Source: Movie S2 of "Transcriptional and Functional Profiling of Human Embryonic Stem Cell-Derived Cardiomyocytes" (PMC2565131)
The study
The authors differentiate human embryonic stem cells (H9 line) towards heart muscle through embryoid bodies grown in suspension and then plated on gelatin. They compare gene expression between stages and with human fetal ventricular cardiomyocytes, record electrical activity and calcium, and transplant the cells into injured mouse hearts.

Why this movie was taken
It is part of the basic description of the cells in culture. Differentiated cultures were dissociated with enzyme and separated on a Percoll density gradient to enrich for cardiomyocytes; this movie is listed as the preparation after that step. Companion movies show an embryoid body and fetal ventricular cardiomyocytes. The view is a single greyscale panel with no fluorescent marker mentioned. No clock or scale bar is visible, and frame interval, magnification and culture age are not stated for the movie. The paper does not say what the large rounded object is; since it is one compact mass, a mix-up with the embryoid body movie (Movie S1) cannot be excluded.

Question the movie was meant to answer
Do the cells in this preparation show any movement, and if so, where and with what time pattern?

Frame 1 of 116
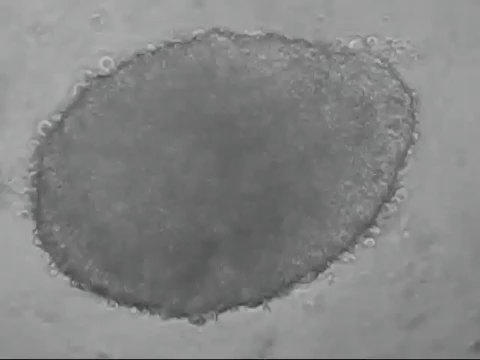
Human embryonic stem cell derivatives are gathered here in one compact, ovoid aggregate, so densely packed that its thick core scatters most of the transmitted light. The cells cohere into a continuous margin, while round, refractile cells or blebs cling outside it, probably loosely attached, shed or dying. Toward one end the tissue transmits more light and its granular, cell-scale texture shows through, so it is probably thinner there.

In other work, stem cell-derived cardiomyocytes beat without nerves: pacemaker-like cells depolarise spontaneously, gap junctions pass the action potential to neighbours, and calcium entering through L-type channels triggers further release from the sarcoplasmic reticulum, so sarcomeres shorten and then relax as calcium is cleared. In a coupled aggregate, even a modest cardiomyocyte population can tug passive neighbours. The movie tests whether this mass moves, whether all of it or one region drives the motion, and whether the motion is rhythmic.

For now the aggregate looks intact, but a single frame cannot show whether it is relaxed or mid-contraction, and nothing marks which cells are cardiac. A freshly dissociated, Percoll-enriched preparation would start as separate cells, so these have either reaggregated or this is an undissociated embryoid body; the frame cannot decide.

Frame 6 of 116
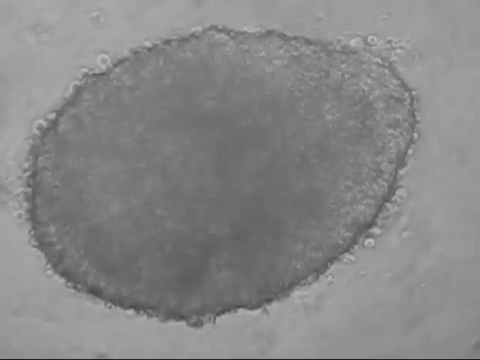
The aggregate is expanding, not drifting: its thick end pushes outward, carrying the attached round cells and an internal speck with it, while the thinner, more translucent end and the debris on the dish hardly move. The upper margin rises and the lower margin descends at the same time, so the mass gains about as much across its width as along its length, between 1 and 2% each.

This is most simply read as relaxation. Frame 1 would then have caught the tissue shortened, and as cardiomyocytes clear calcium into the sarcoplasmic reticulum and out through the sodium-calcium exchanger, cross-bridges release and stretched elastic tissue recoils. Expansion along two axes suggests contractile cells lying in more than one direction. The core's slight paling says nothing about its thickness, because the background brightens with it. The still end may be anchored or contain fewer contracting cells.

The movement runs through the whole interval. About a third of it precedes the largest step, at frame 4, and frame 5 only repeats frame 4, so the step probably covers two intervals of a steady expansion. One outward movement does not establish a beat; an inward return would.

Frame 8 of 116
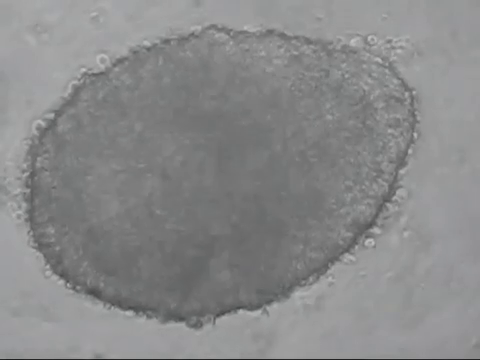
The aggregate is still expanding, with no inward return yet. Its thick end moves outward over both frames at nearly the same pace as just before, with the attached round cells and the internal speck following, and the upper and lower margins keep separating by about the same amount. The thinner end holds, and debris on the dish barely shifts, so this is continuing deformation of the tissue rather than jitter.

A sustained, gradually slowing expansion fits relaxation in progress: in beating heart tissue, falling calcium lets cross-bridges detach while stretched cells and matrix recoil. The tissue has therefore probably not reached its resting phase. Nothing here reports voltage or calcium, and a single passive displacement remains possible. The altered mottling inside the core looks like video compression refreshing, not cells rearranging.

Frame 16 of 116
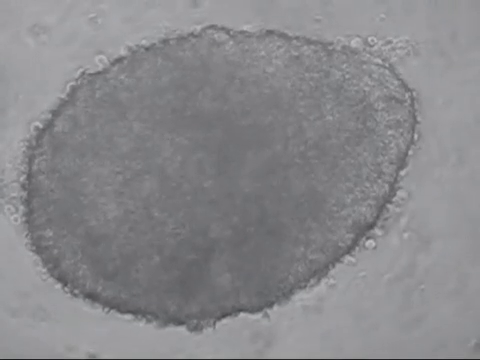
The aggregate is still expanding but ever more slowly, with no inward return and so no contraction yet. Its thick end creeps outward, carrying the attached round cells and the internal speck, and the upper-to-lower span keeps growing as well, mostly through descent of the lower margin. The creep is faster before about frame 12 and slight by frame 16. Debris on the dish shifts the same way about half as far as the thick end, so part of that end's travel is shared motion, but the growing distance between the two ends is real lengthening.

An expansion with a slowing tail fits heart tissue finishing relaxation: as residual calcium is cleared, the last cross-bridges detach while stretched cells and matrix recoil viscoelastically. The smaller movement of the thinner end suggests that it is held by attachment, or that fewer cells pull along it; these outlines cannot separate the two. Passive settling after a disturbance could give the same curve, so an active inward stroke is still the decisive test.

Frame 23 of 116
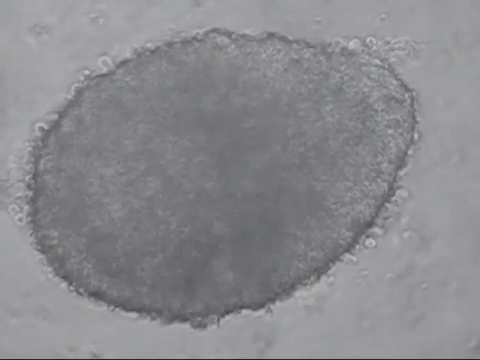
The aggregate now contracts: its thick end reverses direction and pulls inward, the return stroke the earlier notes were waiting for. The margin is nearly still until about frame 20, then retracts rapidly through frames 21 to 23, carrying the attached round cells with it. The upper margin drops and the lower edge lifts in the same frames, so the mass narrows about as much as it shortens. The thinner end shifts very little, toward the centre, while debris on the dish shifts slightly the opposite way, so this is tissue deformation rather than drift.

Reversal after a quiet phase makes passive settling unlikely and favours contraction. Probably an action potential has spread through coupled cardiomyocytes, raising calcium so that myosin pulls on sarcomeric actin; neither voltage nor calcium is visible here. Nearly simultaneous retraction along two axes fits coupled cells lying in several orientations, although a smaller contractile group could drag its neighbours. The cell types remain unmarked. Frame 23 may not be the peak, and rhythm still requires a further relaxation and another contraction.

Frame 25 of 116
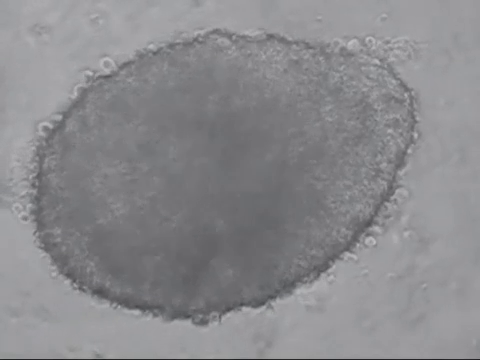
The aggregate is still contracting, without a pause. Its thick end pulls inward in both frames, more in the second, while the upper margin drops and the lower margin lifts, carrying the attached round cells along. The thinner end also moves very slightly toward the centre, and debris on the dish shifts much less than the thick end. The pace resembles that of frames 21 to 23, so this is one continuous stroke.

Continued shortening in the same direction suggests that cardiomyocytes are still generating force, probably because calcium remains bound to troponin and myosin keeps cycling on actin. The thick end and both flanks retract together, as coupled tissue would, though passive cells could simply be pulled along. The core also looks slightly darker, which would fit tissue thickening as its outline shrinks, but compression blurs its texture here. Frame 23 was therefore not the peak, and with no relaxation yet, peak and rhythm remain open.

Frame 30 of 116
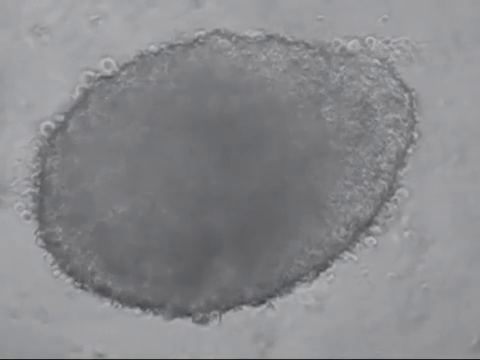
The aggregate reaches peak shortening. Its thick end creeps inward by shrinking steps from frame 26 and stops at about frames 29 to 30, carrying the attached round cells. The upper and lower margins close slightly further, and the thinner end hardly moves. No outward return has begun.

Slowing to a stop would fit cross-bridge force coming into balance with stretched matrix and passive neighbours, probably with calcium still raised. Since frame 20 the aggregate has shrunk by roughly 4% in length and nearly 5% across, most of it within five or six frames.

The timing supports the labels given so far. This inward stroke is about twice as fast at its quickest as most of the outward movement that opened the movie, and stem cell-derived cardiomyocytes in other work likewise take longer to relax than to contract (PMC3984432). Narrowing across the mass together with shortening also argues against contraction elsewhere merely pushing the thick end about. The core's paler patch fades, perhaps from thickening, but compression smoothing explains it equally well.

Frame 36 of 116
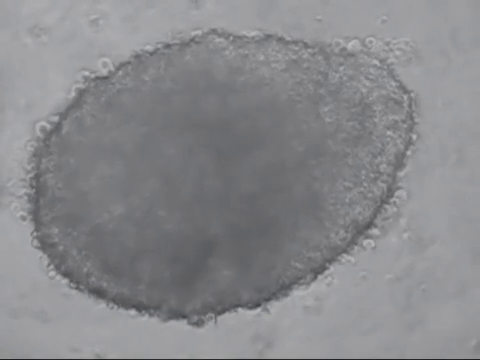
The aggregate relaxes again. Its thick end stops retracting and moves outward, carrying the attached round cells and internal texture with it, which is the return stroke that the earlier inward movement needed. The margin is almost still until about frame 31, edges outward through 33, then speeds up to its largest step at 36. The projection on the lower margin travels about as far, though more obliquely, and the distance between upper and lower margins grows along with the length. The thinner end moves no more than the small shift shared by debris on the dish.

Out, in and out again supports active, repeated contraction over one passive disturbance. Cardiomyocytes are now probably clearing calcium, releasing cross-bridges and letting stretched tissue recoil. The gradual start followed by acceleration would suit early relaxation, and growth along both axes fits that better than one region pushing the thick end outward.

The previous outward movement was fastest at about frame 4, roughly 30 frames earlier. One such interval hints at a cycle but cannot establish regularity.

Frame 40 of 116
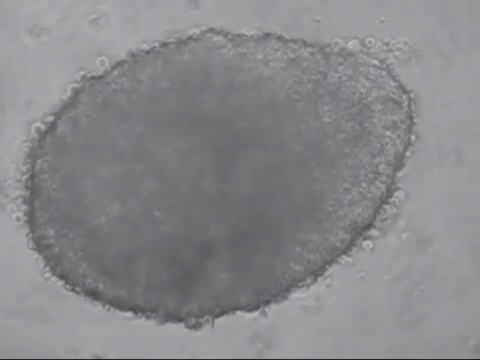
The aggregate is in the middle of its relaxation, lengthening at an almost steady pace as its cardiomyocytes probably lose force. Its thick end moves outward by similar steps from 36 to 40, only slightly smaller toward the end, carrying the attached round cells well beyond the slight shift shared by debris on the dish. The mass widens as fast as it lengthens. By frame 40 it has regained rather more than half of the length lost in the contraction, so much of the recoil is still to come. It probably reflects falling calcium and cross-bridge release, together with viscoelastic recoil of cells and matrix.

The internal speck travels about three quarters as far as the thick end's edge. The projection on the lower margin travels almost as far as that edge but obliquely, away from the body of the tissue, whereas the thinner end barely exceeds the debris shift. Tissue is therefore spreading outward in several directions rather than the thick end being carried as a block, which fits contractile cells distributed through much of the mass, although passive neighbours would stretch too.

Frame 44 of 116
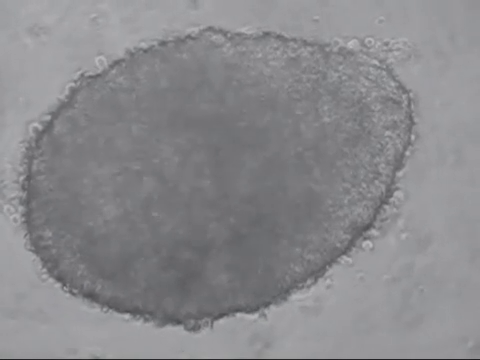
The aggregate is still relaxing, somewhat more slowly. Its thick end moves outward in every frame from 41 to 44 with gradually shrinking steps, and the upper and lower margins separate by a similar amount. The attached round cells and the internal speck travel with it, well beyond the slight shift shared by debris on the dish, while the thinner end hardly moves. About four fifths of the length lost in the contraction has now returned. Most cross-bridges have probably detached by now, leaving slow recoil of stretched cells and matrix. The sharper mottling in the core at 44 looks like compression refreshing.

The slowing resembles the end of the first outward phase, and a similar time course twice over favours a repeating beat. If the cycle repeats, the thick end should retract again around frames 52 to 56.

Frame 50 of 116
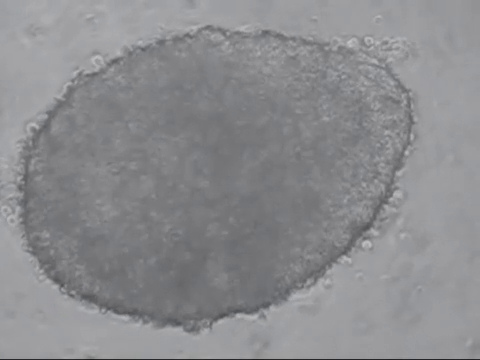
The aggregate is completing its expansion. Its thick end creeps outward slowly through frame 50 with no abrupt step, and the attached round cells and granular texture follow, while the thinner end is nearly still and the upper and lower margins separate a little further. It is now close to the extended size it had before the first contraction. If outward movement is relaxation, the cardiomyocytes are probably generating little force while stretched cells and matrix recoil. Any slow pacemaker depolarisation toward the next action potential is invisible here.

The thick end's travel overstates the creep, because debris on the dish beside it shifts about as far, while debris near the thinner end shifts less. The moving mass may be dragging nearby fluid or loosely attached material, and slight image drift probably contributes. The distance between the two ends still grows, as does the width, and shared motion cannot produce either, so part of the creep is real relaxation.

The first extended phase also lasted about 15 frames after the fast outward movement, so the absence of retraction now fits a repeating cycle without yet confirming it.

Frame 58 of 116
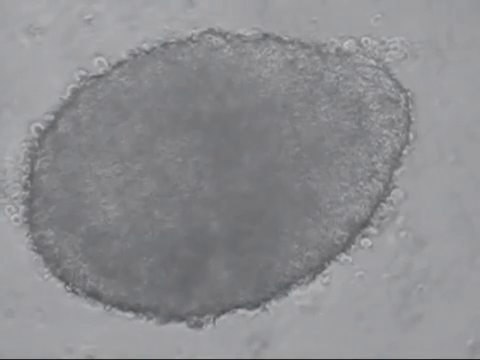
The aggregate is contracting again. Its thick end holds its extended position until about frame 54, begins to retract at 55 and 56, then pulls inward fast through 58. The upper margin drops and the lower margin lifts in the same frames, and the round cells on the thinner end also shift toward the centre, slightly more clearly than in the first contraction, while most debris on the dish hardly moves.

Inward movement from all sides makes active shortening the better reading. Coupled cardiomyocytes have probably fired together, with calcium engaging actin and myosin, and the darker core would fit tissue thickening as its outline shrinks, although compression also smooths it. The loosely attached cells beside the thick end follow about four fifths of its movement, as weakly tethered cells might.

The previous retraction began around frames 20 to 21, about 35 frames earlier, similar to the roughly 32 between the fastest parts of the outward strokes. The onset falls within the window forecast, and the repeat supports a rhythmic beat; its real rate remains unknown.

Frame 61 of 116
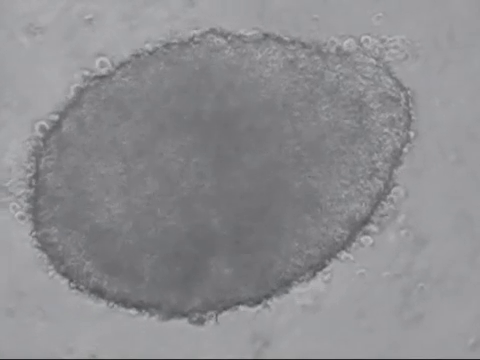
The aggregate continues its second contraction, with its thick end retracting further by steadily smaller steps from 59 to 61 and carrying the attached round cells and internal texture. The lower margin keeps lifting, while the upper margin, which dropped quickly at the start, barely moves. Cardiomyocytes are probably still cycling cross-bridges at raised calcium, and the smooth slowing would fit force approaching balance with stretched matrix and passive cells.

The first contraction had the same shape, fast for about five frames and then fading, so the two beats look alike.

The thinner end does not continue toward the centre and shifts very slightly the other way, but nearby debris shifts that way at least as far, so this is probably shared motion. Its pull toward the centre at the onset of both contractions shows that it takes part in shortening and is less mobile rather than firmly anchored. The loose cells beside the thick end now follow most of its movement, so any lag is brief.

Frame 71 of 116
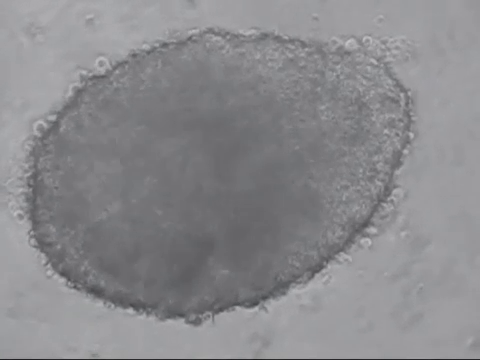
The aggregate completes its second contraction and begins to lengthen again. Its thick end creeps inward by fading steps to about frame 65, as expected when cross-bridge force comes into balance with stretched matrix and passive neighbours. It then reverses slowly from 66 and moves outward more clearly by 70 to 71, carrying the attached round cells and the projection on the lower margin. The thinner end barely moves, and nearby debris shifts much less than the thick end. Cardiomyocytes are probably now clearing calcium and releasing cross-bridges.

Peak shortening falls about 35 frames after the first, at frames 29 to 30, and the contraction onsets are separated by the same interval. That makes spontaneous rhythmic beating the best explanation, probably driven by pacemaker-like cells.

The core keeps darkening and looks smoother even as the tissue lengthens, so its darkness is an unreliable sign of contractile thickening; compression and exposure probably contribute.

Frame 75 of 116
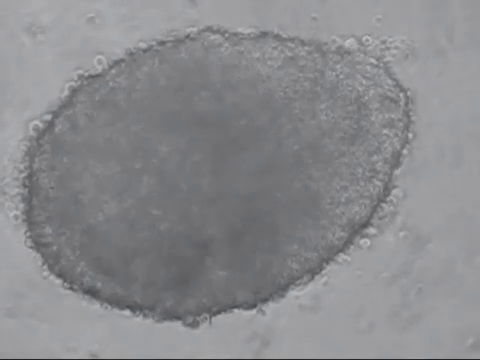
The aggregate is well into its third relaxation, with cardiomyocytes probably losing force as calcium returns to the sarcoplasmic reticulum or leaves through the sodium-calcium exchanger. Its thick end moves outward by nearly equal steps throughout the interval, carrying the attached round cells and the internal speck nearly as far as its margin, while the thinner end and most debris on the dish shift far less. The mass widens as fast as it lengthens.

The even pace matches the previous relaxation and is much slower than either contraction, as expected when cross-bridges detach gradually and tissue recoils against viscous resistance.

The projection on the lower margin moves almost as far as the thick end but obliquely, outward from the body of the tissue as well as along it. Displacement along the long axis declines toward the thinner end, while the flanks spread sideways, as in tissue that stretches in two directions and is held mainly near its thinner end. It still does not locate the contractile cells, because passive neighbours stretch too.

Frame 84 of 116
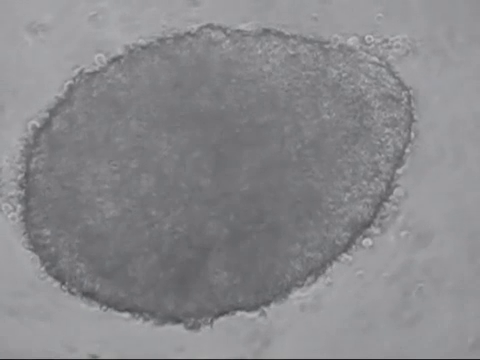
The aggregate is finishing its third relaxation and has entered the slow, extended phase. Its thick end moves outward until about frame 78 and then almost stalls, but the relaxation does not stop there: the thinner end with its attached cells now edges outward, and the upper and lower margins separate about as far as either end moves. The mass therefore keeps growing along both axes at a gently slowing pace. Cardiomyocytes have probably cleared most activating calcium, leaving viscoelastic recoil of cells and matrix to provide the remaining lengthening. This third repeat of an expansion that fades into a tail supports one stereotyped beat cycle.

Nearby debris shares more than half of the thinner end's shift, through dragged fluid or image drift. That shared motion runs against the thick end, which explains why the thick end seems to stall while the tissue still lengthens. The thinner end is better described as less mobile than strictly anchored. The renewed mottling in the core at 84 fits compression refreshing.

No retraction has begun. Given onsets near frames 20 and 55, the next is expected around frames 90 to 93.

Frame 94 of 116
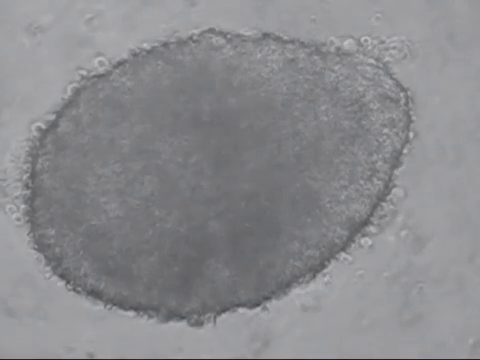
The aggregate has begun its third contraction, inside the window forecast from the earlier beats. Its thick end stays extended through frame 90, begins to pull inward at 91 and moves fast from 92 to 94, while the upper margin drops and the lower margin lifts by comparable amounts. Cardiomyocytes have probably fired together again, with calcium releasing troponin's block so that myosin can pull on actin. Onsets near frames 20, 55 and 91 are about 35 frames apart, so the rhythm now looks regular, as expected of a spontaneous pacemaker, although the rate in real time remains unknown.

Debris beyond the upper margin on the thick side shifts slightly the opposite way from the retracting tissue, so image drift cannot explain the stroke. The thinner end and its attached cells also move toward the centre, further than most debris there, as they did at the onset of both earlier contractions, which favours a less mobile end over a fixed anchor. The loose cells beside the thick end follow about four fifths of its movement, repeating the small shortfall seen at frame 58.

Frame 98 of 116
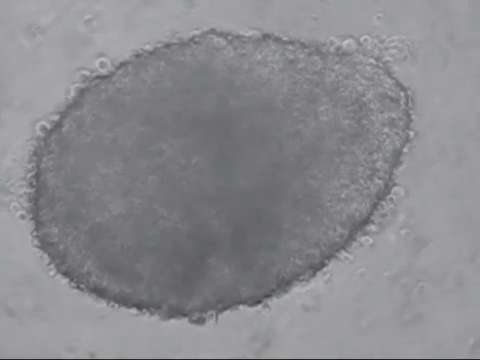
The aggregate is deep in its third contraction, its cardiomyocytes probably still generating force while calcium stays bound to troponin. The thick end retracts further through frame 98 by steadily shrinking steps, carrying its attached round cells and nearby texture, and the lower flank lifts. The lower-margin projection moves about three quarters as far and the thinner end hardly shifts, so shortening again accumulates along the mass toward its more mobile end. Debris on the dish moves little and not in one shared direction, so this is not drift.

The upper margin made most of its inward movement in the first few frames and now barely moves, as in the second contraction. This fast start followed by a fading tail is the same shape as in both earlier contractions, as expected if each action potential evokes a stereotyped calcium rise.

The loose cells beside the thick end now follow nearly all of its movement, as at frame 61, so any delay is brief. No relaxation has begun.

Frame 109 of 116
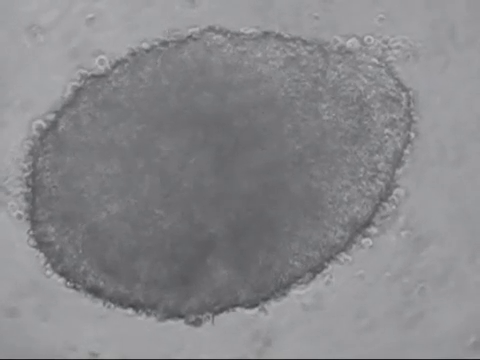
The aggregate reaches full shortening and then starts its fourth relaxation. Its thick end creeps inward by fading steps to about frame 102, pauses, loosens slightly through 103 to 105 and then moves outward steadily from 106, with its largest step at about 108. Cardiomyocytes have probably begun clearing calcium and releasing cross-bridges, letting stretched matrix and passive neighbours recoil.

Peak shortening has come near frames 30, 65 and 102, and each inward phase has lasted about 10 to 12 frames before release. Both halves of the cycle therefore repeat with similar timing, as expected when each pacemaker-triggered action potential evokes a stereotyped calcium rise and fall.

The loose cells beside the thick end stop and reverse together with the margin, so they follow it closely by this stage. The thinner end's attached cells also edge outward before about frame 105, but debris there shifts about as much, so this cannot be assigned to tissue lengthening.

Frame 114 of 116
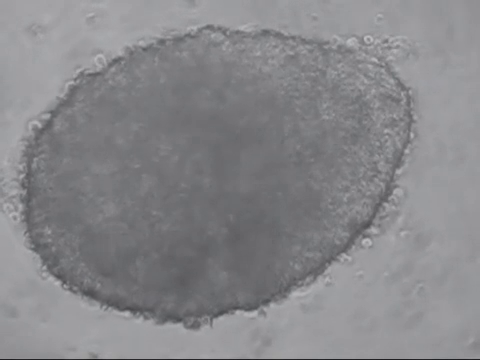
The aggregate is most of the way through its fourth relaxation, with its cardiomyocytes probably losing cross-bridges as calcium is pumped away and stretched matrix recoils. Its thick end pushes outward fastest through frame 111, then by smaller steps to 114, so the stroke is beginning to fade as the earlier ones did. The upper and lower margins keep separating throughout, the lower-margin projection travels obliquely about three quarters as far as the thick end, and the thinner end stays within the slight debris shift. About three quarters of the length lost in the contraction has returned.

The loose cells beside the thick end travel outward about as far as the margin. During the first frames of each contraction they fell slightly short of it, which might mean that advancing tissue pushes them directly while retreating tissue pulls them through weak tethers, but the difference is small.

The movie therefore shows three contractions and four relaxations at near-regular spacing, consistent with spontaneous, coupled beating. The real rate, the pacemaker site, the contractile cells' identity and whether this is a Percoll reaggregate remain unresolved.

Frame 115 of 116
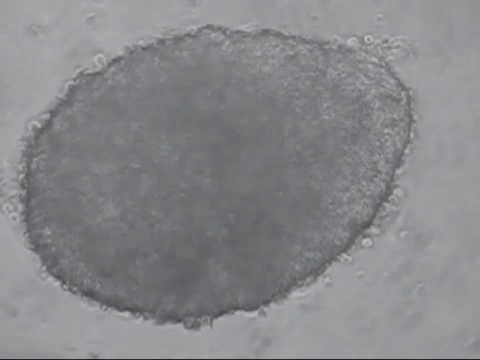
The aggregate expands only slightly over this single frame. Its thick end and the loose cells beside it edge outward, the lower margin descends a little and the upper margin rises, while the thinner end holds position. The fourth relaxation is therefore slowing but not finished, with about four fifths of the lost length regained. Cardiomyocytes have probably shed most of their cross-bridge force as calcium falls, leaving slow viscoelastic recoil of cells and matrix.

The core's mottling alters more than the margin moves, so this looks like compression refreshing rather than cells moving or calcium changing.

No new contraction has begun, and none would be expected yet: with inward onsets near frames 20, 55 and 91, the next would fall around frame 126, after the movie ends. The fourth relaxation is therefore only partly recorded.

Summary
Human embryonic stem cell derivatives form one compact aggregate that rhythmically shrinks and expands, best explained by coupled cardiomyocytes beating spontaneously. In other work, pacemaker-like cells depolarise on their own, gap junctions spread the action potential, and calcium lets myosin pull on actin until it is cleared; none of these steps is marked here.

The aggregate starts shortened and is already expanding in the first frames. It contracts from about frames 20, 55 and 91, reaches peak shortening near 30, 65 and 102, and then relaxes. The last relaxation is incomplete when the movie ends. The cycle is about 35 frames, but its real duration is unknown. Each contraction shortens the aggregate by roughly 4% and narrows it by nearly 5%. Most of this happens in 5 to 6 frames, whereas the equivalent part of relaxation takes about 14 to 15.

Debris on the dish also moves: between frames 25 and 50 it shifts in the same direction as the thick end and about a third as far. The strains above come from distances within the tissue, so this shared motion does not enter them.

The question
The preparation moves, and this movie answers that clearly for the one aggregate shown. The whole outline takes part. Displacement is largest at the thick end, clear at the upper and lower margins and smallest at the thinner end, which still moves toward the centre at the onset of each contraction. The pattern repeats near-regularly: contractions run through frames 20–30, 55–65 and 91–102, each followed by a slow relaxation or, at the end, part of one. Frames 30 and 54 show the shortened and extended shapes best.

The answer is partial in other respects. Three contractions cannot establish long-term regularity, there is no clock to give a rate, and displacement does not locate the contractile or pacemaker cells. The companion embryoid body movie shows a different, irregular and lobed mass that also beats. Dispersed stem cell-derived cardiomyocytes can regather into round clusters (PMC8178324), so reaggregation is plausible, but this mass cannot show that Percoll-enriched cells specifically are beating, since a movie mix-up remains possible.

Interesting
First, the aggregate shrinks about equally in length and width. Contractile cells probably lie in several orientations, with the tissue thickening in depth as its outline shrinks. The shape change is secure and repeats in all three beats; its cause is not. Side-view or volumetric imaging and sarcomere staining would test it.

Second, the strain is uneven. The thick and middle parts shorten by 4 to 5% along and across the mass, whereas the thinner third narrows by about 3.5% but hardly shortens lengthwise. Cells there could be aligned across the mass, tethered along it, or fewer in number. I am moderately confident of the pattern, less of the reason. Troponin staining, calcium imaging and detaching the aggregate would separate these.

Third, contraction is two to three times faster than relaxation, in the same sense as in single stem cell-derived cardiomyocytes (PMC3984432). Slow calcium removal, slow cross-bridge detachment or viscous recoil of passive tissue could each set the slower phase. The asymmetry is clear in every complete beat. Simultaneous calcium and motion imaging would show whether calcium or mechanics limits relaxation.

